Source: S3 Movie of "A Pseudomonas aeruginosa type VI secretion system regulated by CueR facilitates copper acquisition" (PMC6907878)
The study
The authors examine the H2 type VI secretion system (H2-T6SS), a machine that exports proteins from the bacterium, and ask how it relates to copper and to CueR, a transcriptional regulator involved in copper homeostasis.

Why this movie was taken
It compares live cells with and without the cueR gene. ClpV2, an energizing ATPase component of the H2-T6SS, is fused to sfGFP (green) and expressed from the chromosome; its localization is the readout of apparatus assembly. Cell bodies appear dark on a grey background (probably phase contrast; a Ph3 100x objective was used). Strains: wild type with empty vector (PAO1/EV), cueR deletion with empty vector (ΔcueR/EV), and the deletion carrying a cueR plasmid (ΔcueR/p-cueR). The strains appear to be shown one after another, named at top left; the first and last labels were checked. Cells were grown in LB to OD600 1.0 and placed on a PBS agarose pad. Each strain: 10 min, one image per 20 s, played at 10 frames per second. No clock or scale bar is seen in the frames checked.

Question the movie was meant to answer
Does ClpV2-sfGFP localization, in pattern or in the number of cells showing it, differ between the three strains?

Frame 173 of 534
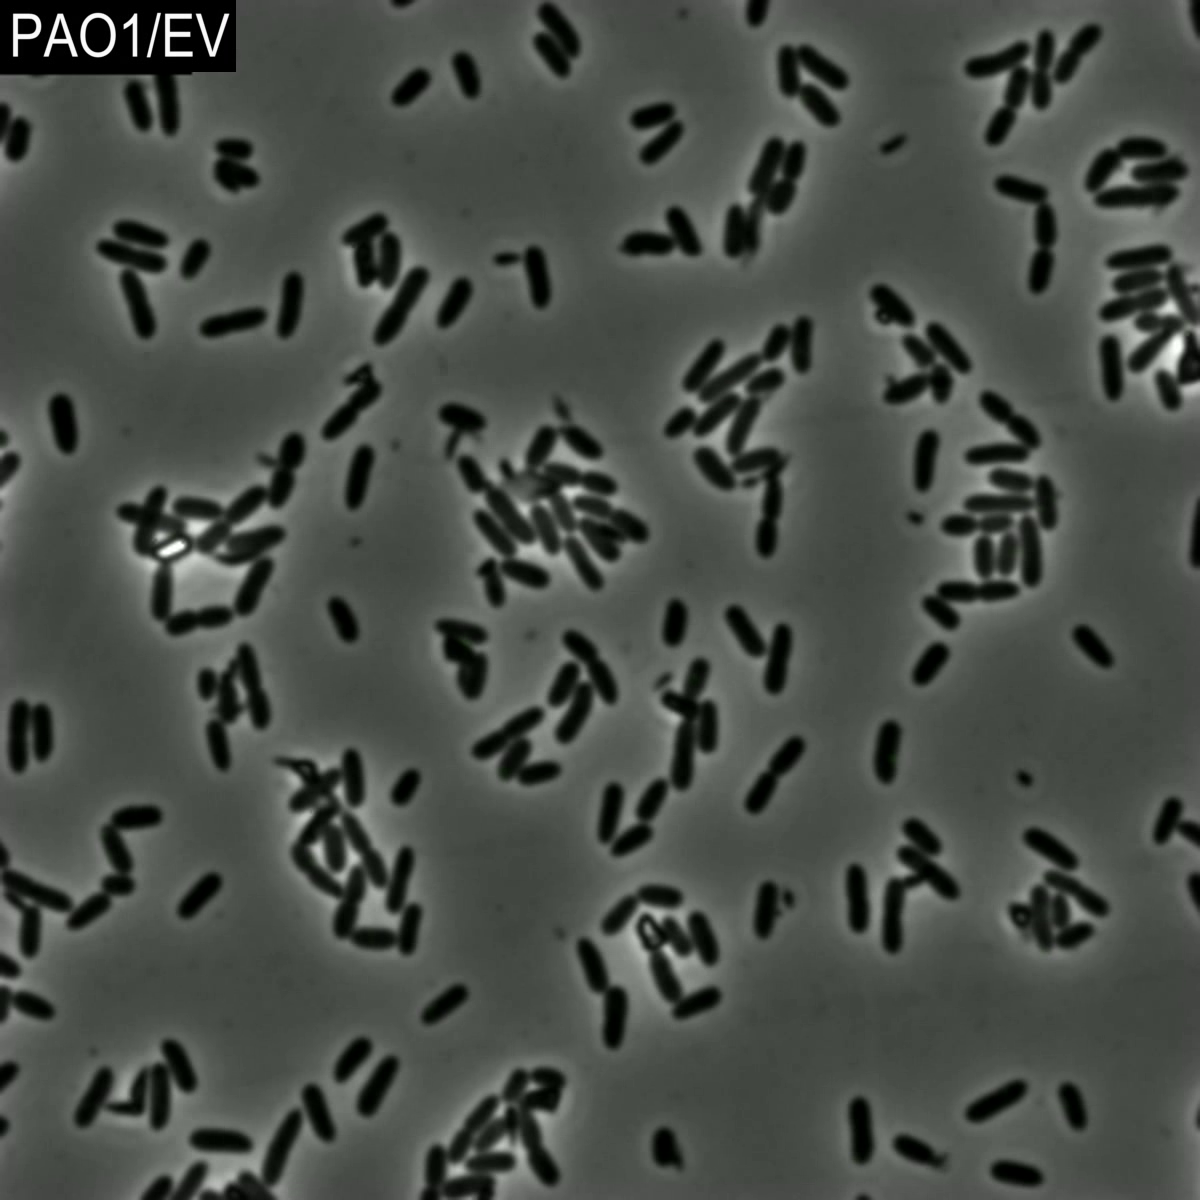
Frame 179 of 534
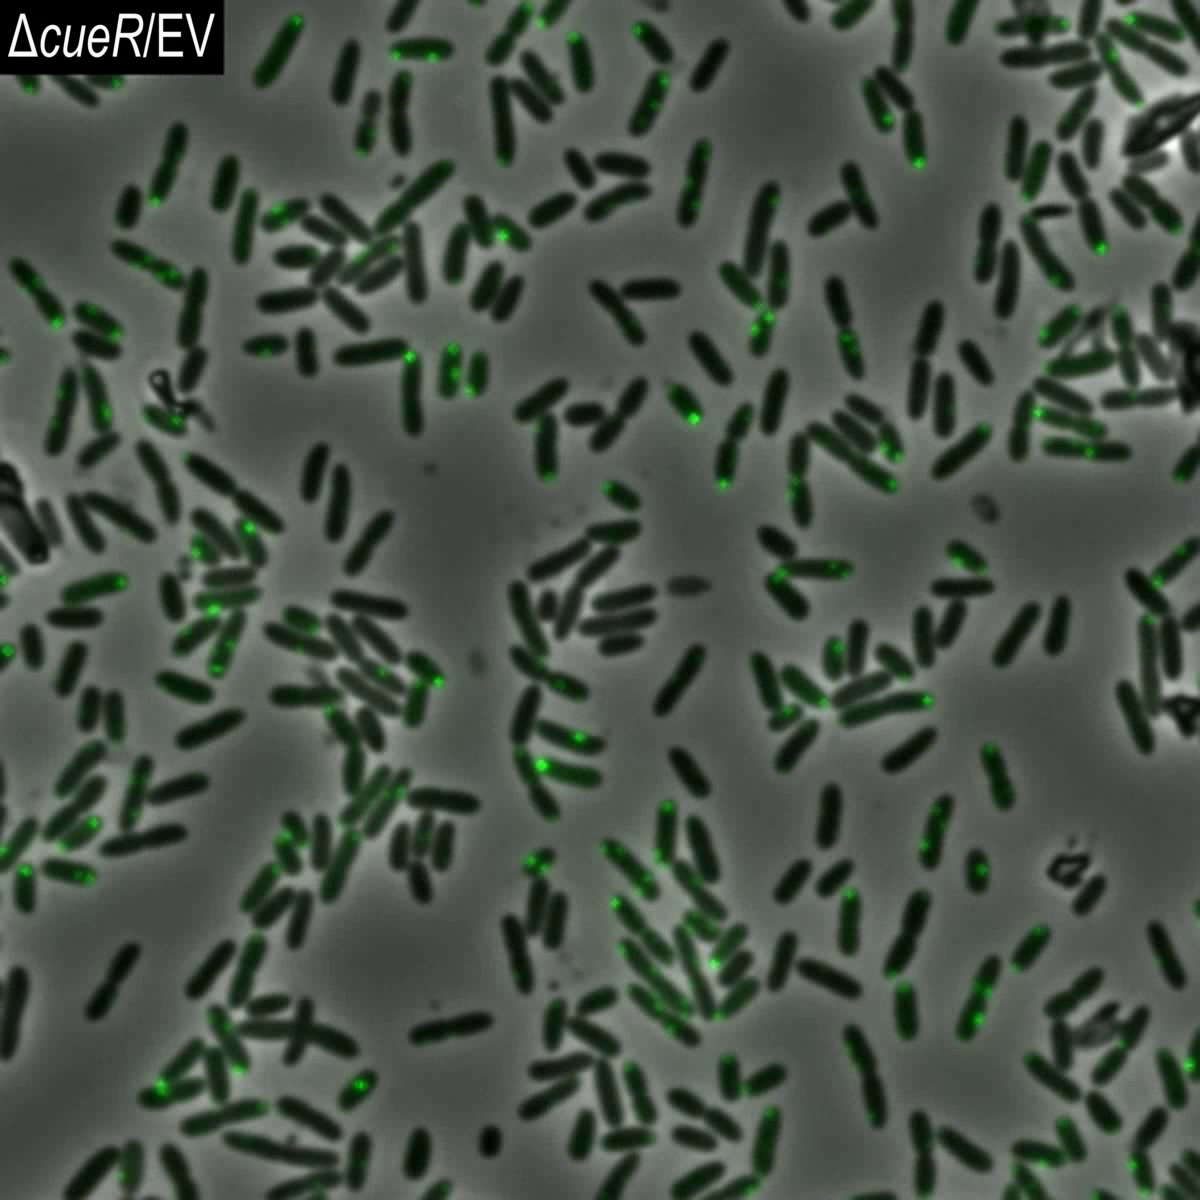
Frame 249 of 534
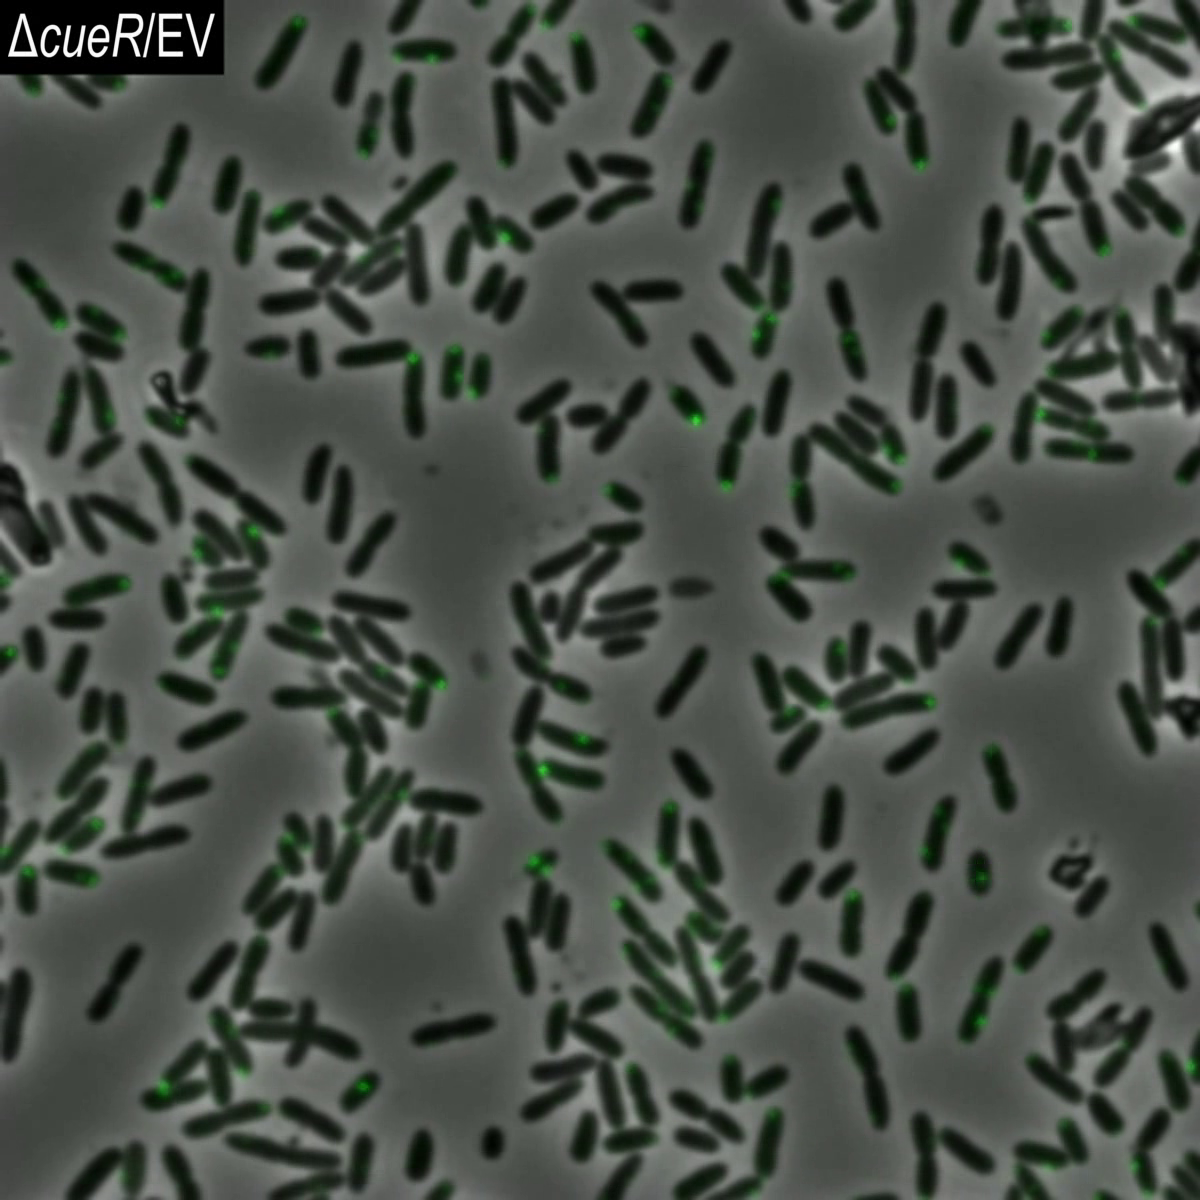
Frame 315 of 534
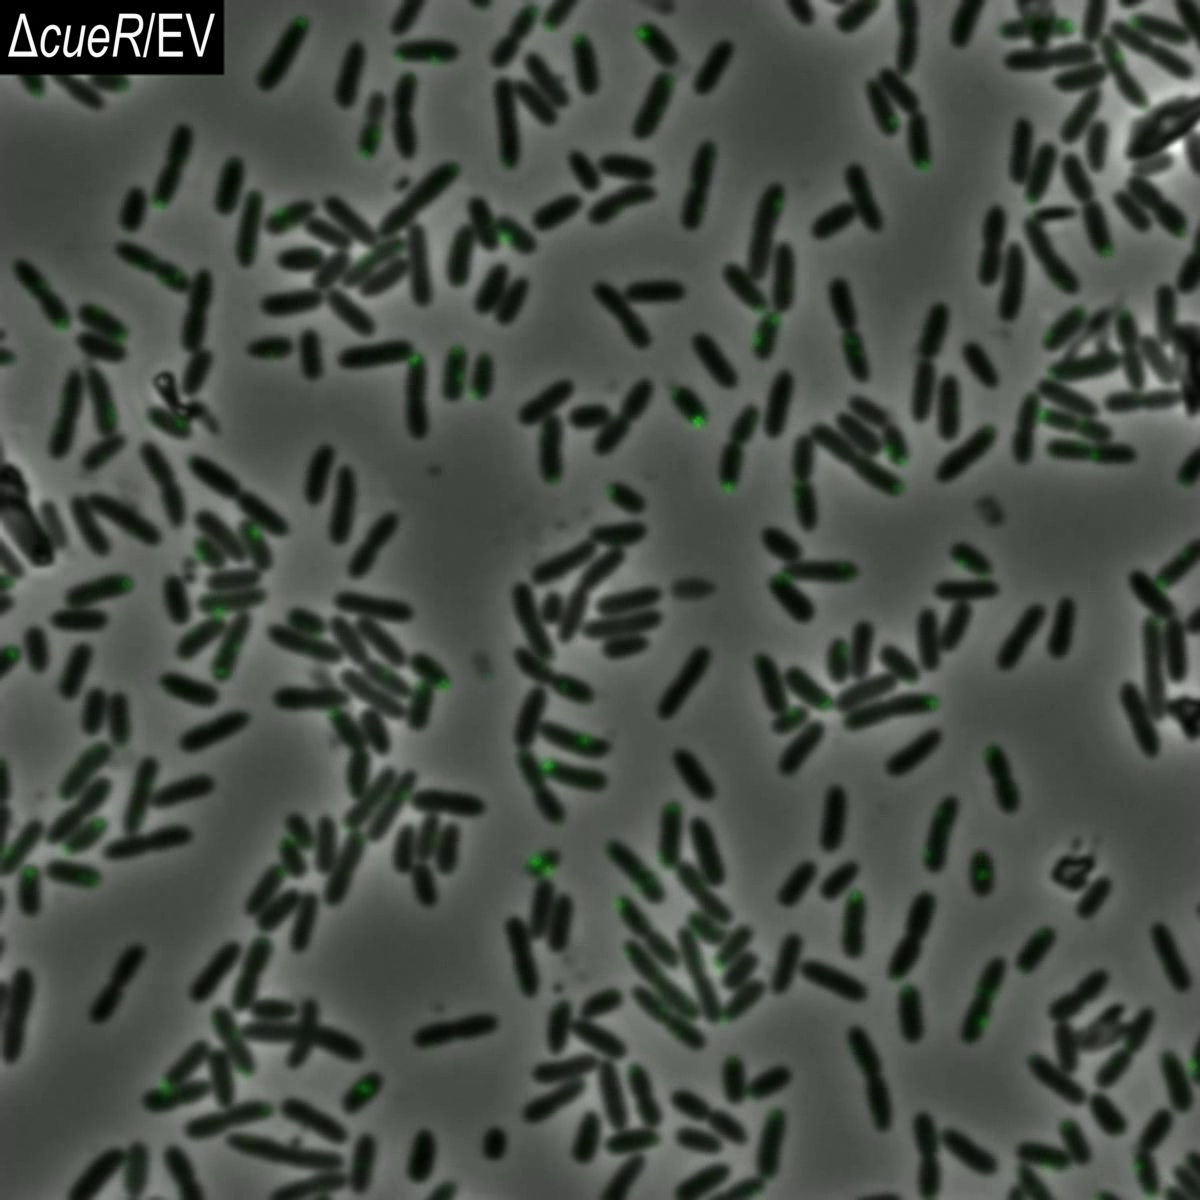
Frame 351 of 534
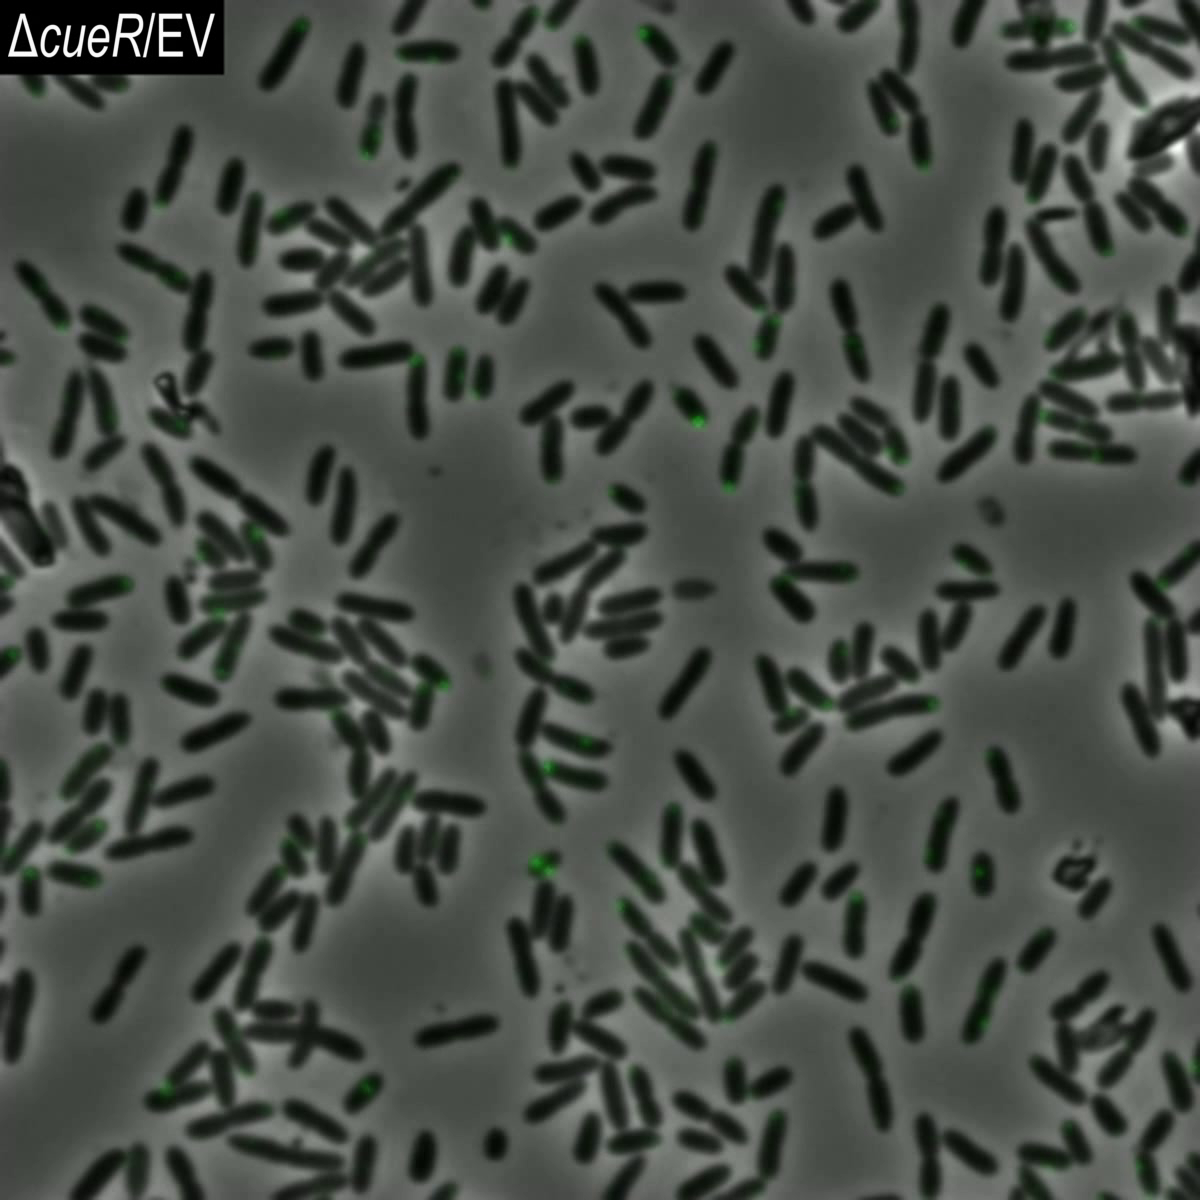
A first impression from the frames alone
One ClpV2 focus travels pole to pole inside a ΔcueR cell, while almost all others are fixed. The frame-by-frame notes record a single focus moving from mid-cell to one pole, to the other and back, often crossing most of the rod between images, with similar brightness throughout. A T6SS is anchored in the envelope through its baseplate and membrane complex, so an assembled machine should not travel this way. The focus could be a free ClpV2 aggregate, a detached contracted sheath still holding ClpV2, or a particle carried by an active positioning system. Successive firing at distant sites is less likely because nearly always exactly one focus is present. If it is a detached sheath, H2 sheaths may survive release and be slow to dismantle.

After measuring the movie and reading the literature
One glowing secretion-ATPase spot roams its cell
In one bacterium, a single bright spot of the secretion-machine ATPase ClpV2 appears at scattered places throughout the cell over ten minutes while the other bright spots counted (72 of 73 in that strain) stay put, and the simplest but untested reading is a loose protein clump not attached to the cell envelope.

What cannot be tested comes first: with one image per 20 s and no sheath label, this movie cannot show that the spot is one continuous object, nor what it is made of.

ClpV2 is the ATPase that recycles the spent sheath of the H2 type VI secretion machine, and the authors used ClpV2-sfGFP spots as a sign of assembled machines. The first reader saw one spot travelling in a ΔcueR cell while almost all others are fixed. The pixels bear this out for one cell: 1 of 73 bright ΔcueR spots, in 1 of 3 movies.

The section contains 30 separate images. In an isolated short rod that hardly moves, a round spot is present in every image, at either end or in the middle. It steps 11.5 px per 20 s on average, against roughly 1 px or less for 65 bright spots in the same field. Positions are uncorrelated and displacement is saturated at the first interval, so 'travels and returns' is really a random scatter sampled too slowly to show a path. Size and mean brightness are ordinary, but intensity fluctuates about three times as much as in fixed spots, and a weaker second spot appears in two images.

An automatic search found 12 jumps, all in this cell, and none in the complemented strain or seven sections of the other movies. It caught 12 of the 29 known steps, so small or dim movers could be missed. A persistence test kept 559 of 560 spots elsewhere, the exception being a pivoting cell, but that test is weak: it scored even the moving spot's site as filled in 83% of images.

The interpretation is partly supported. An unanchored particle fits best and passive diffusion suffices. My first choice is a plain ClpV2-sfGFP clump: the fusion is probably an extra copy, ClpV-5-sfGFP makes foci in Burkholderia without its secretion genes, and aggregates diffuse in E. coli. Against it, such aggregates tend to be kept out of the nucleoid, whereas half the positions here are central. A detached sheath remains possible. Successive firing is less likely, because there is always one main spot, but is not excluded. Active transport has no support.

The long-lived fixed spots may matter too: in other work ClpV2 tracks over two minutes are discarded. That these are not firing machines is only a possibility.

The source paper's relevant figure and passages report the fraction of cells with spots, not motion. Mobile aggregates and mobile secretion-system parts are known; only this single roaming ClpV2 example is left as new. Faster two-colour imaging, and the fusion in sheath-less or baseplate-less cells, would decide.

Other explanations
(a) Detached contracted H2 sheath or fragment still coated with ClpV2: about 17%. For: detachment of bent sheaths is reported in V. cholerae ΔtagA and H2 appears to lack a TagA homologue. Against: the same paper says H2 sheaths do not bend or grow pole to pole; ClpV normally dismantles contracted sheaths; no sheath label here. (b) Successive firing or reassembly at new sites: about 10%. For: H2 ClpV2 foci in other work are dynamic, and tracks over 2 min are discarded; 20 s sampling cannot link identities; positions are uncorrelated; intensity CV 0.15 against 0.05; a second peak in 2/30 images. Against: one main focus in 30/30 images, never none; no jump events elsewhere. (c) ClpV2 on a laterally mobile membrane complex: about 8%. For: TssJ clusters move in Serratia. Against: sheath, TssM and TssL are roughly fixed there. (d) Active positioning: about 4%; no autocorrelation, but fast motion would be aliased. (e) Artefact (drift, overlapping cells, compression): about 1%; isolated immobile cell, neighbours fixed.

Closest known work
Nearest: PMC3636022 (opened, passages): aggregates in E. coli move by passive Brownian diffusion, confined by the nucleoid. Same: one large mobile cytoplasmic particle. Different: protein, species, mostly polar/mid-cell confinement. PMC6394029 (opened, passages): ClpV-5-sfGFP polar foci without any T6SS-5 proteins; not roaming. PMC11323562 (opened, passages): dynamic ClpV2-mNG foci mark H2 contraction; tracks over 2 min excluded, linking limited to 0.2 µm, so such a focus would not be seen as one track. PMC6745524 (opened, passages): H2 sheaths slow and stable, 'dynamic sheath spots' in ΔtssA2, sheath detachment in V. cholerae ΔtagA. PMC7545191 (opened, passages): polar foci resembling aggregates, and sheaths without an intact membrane complex/baseplate. PMC10618060 (opened, passages): motile TssJ clusters in Serratia, other parts fixed. Left as new: a single example of a ClpV2 focus roaming one cell; no description was found in the searches made.

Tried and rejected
Stage drift and cell motion: rejected. Held frames accounted for. Overlapping cells: isolated rod. Other strong-residual sites at (540,771), (754,333), (820,700): foci that fade or shift slightly. ΔretS (1077,582): a pivoting cell; (1135,58): a focus that fades in place late in the section, so not every focus is constant. Directed or oscillating motion: no autocorrelation at 20 s, faster motion not testable. KS against uniform occupancy p=0.028: nominally non-uniform, but the range was chosen by eye, so not relied on. Persistence test found weakly sensitive, so the claim rests on the track and the jump detector.

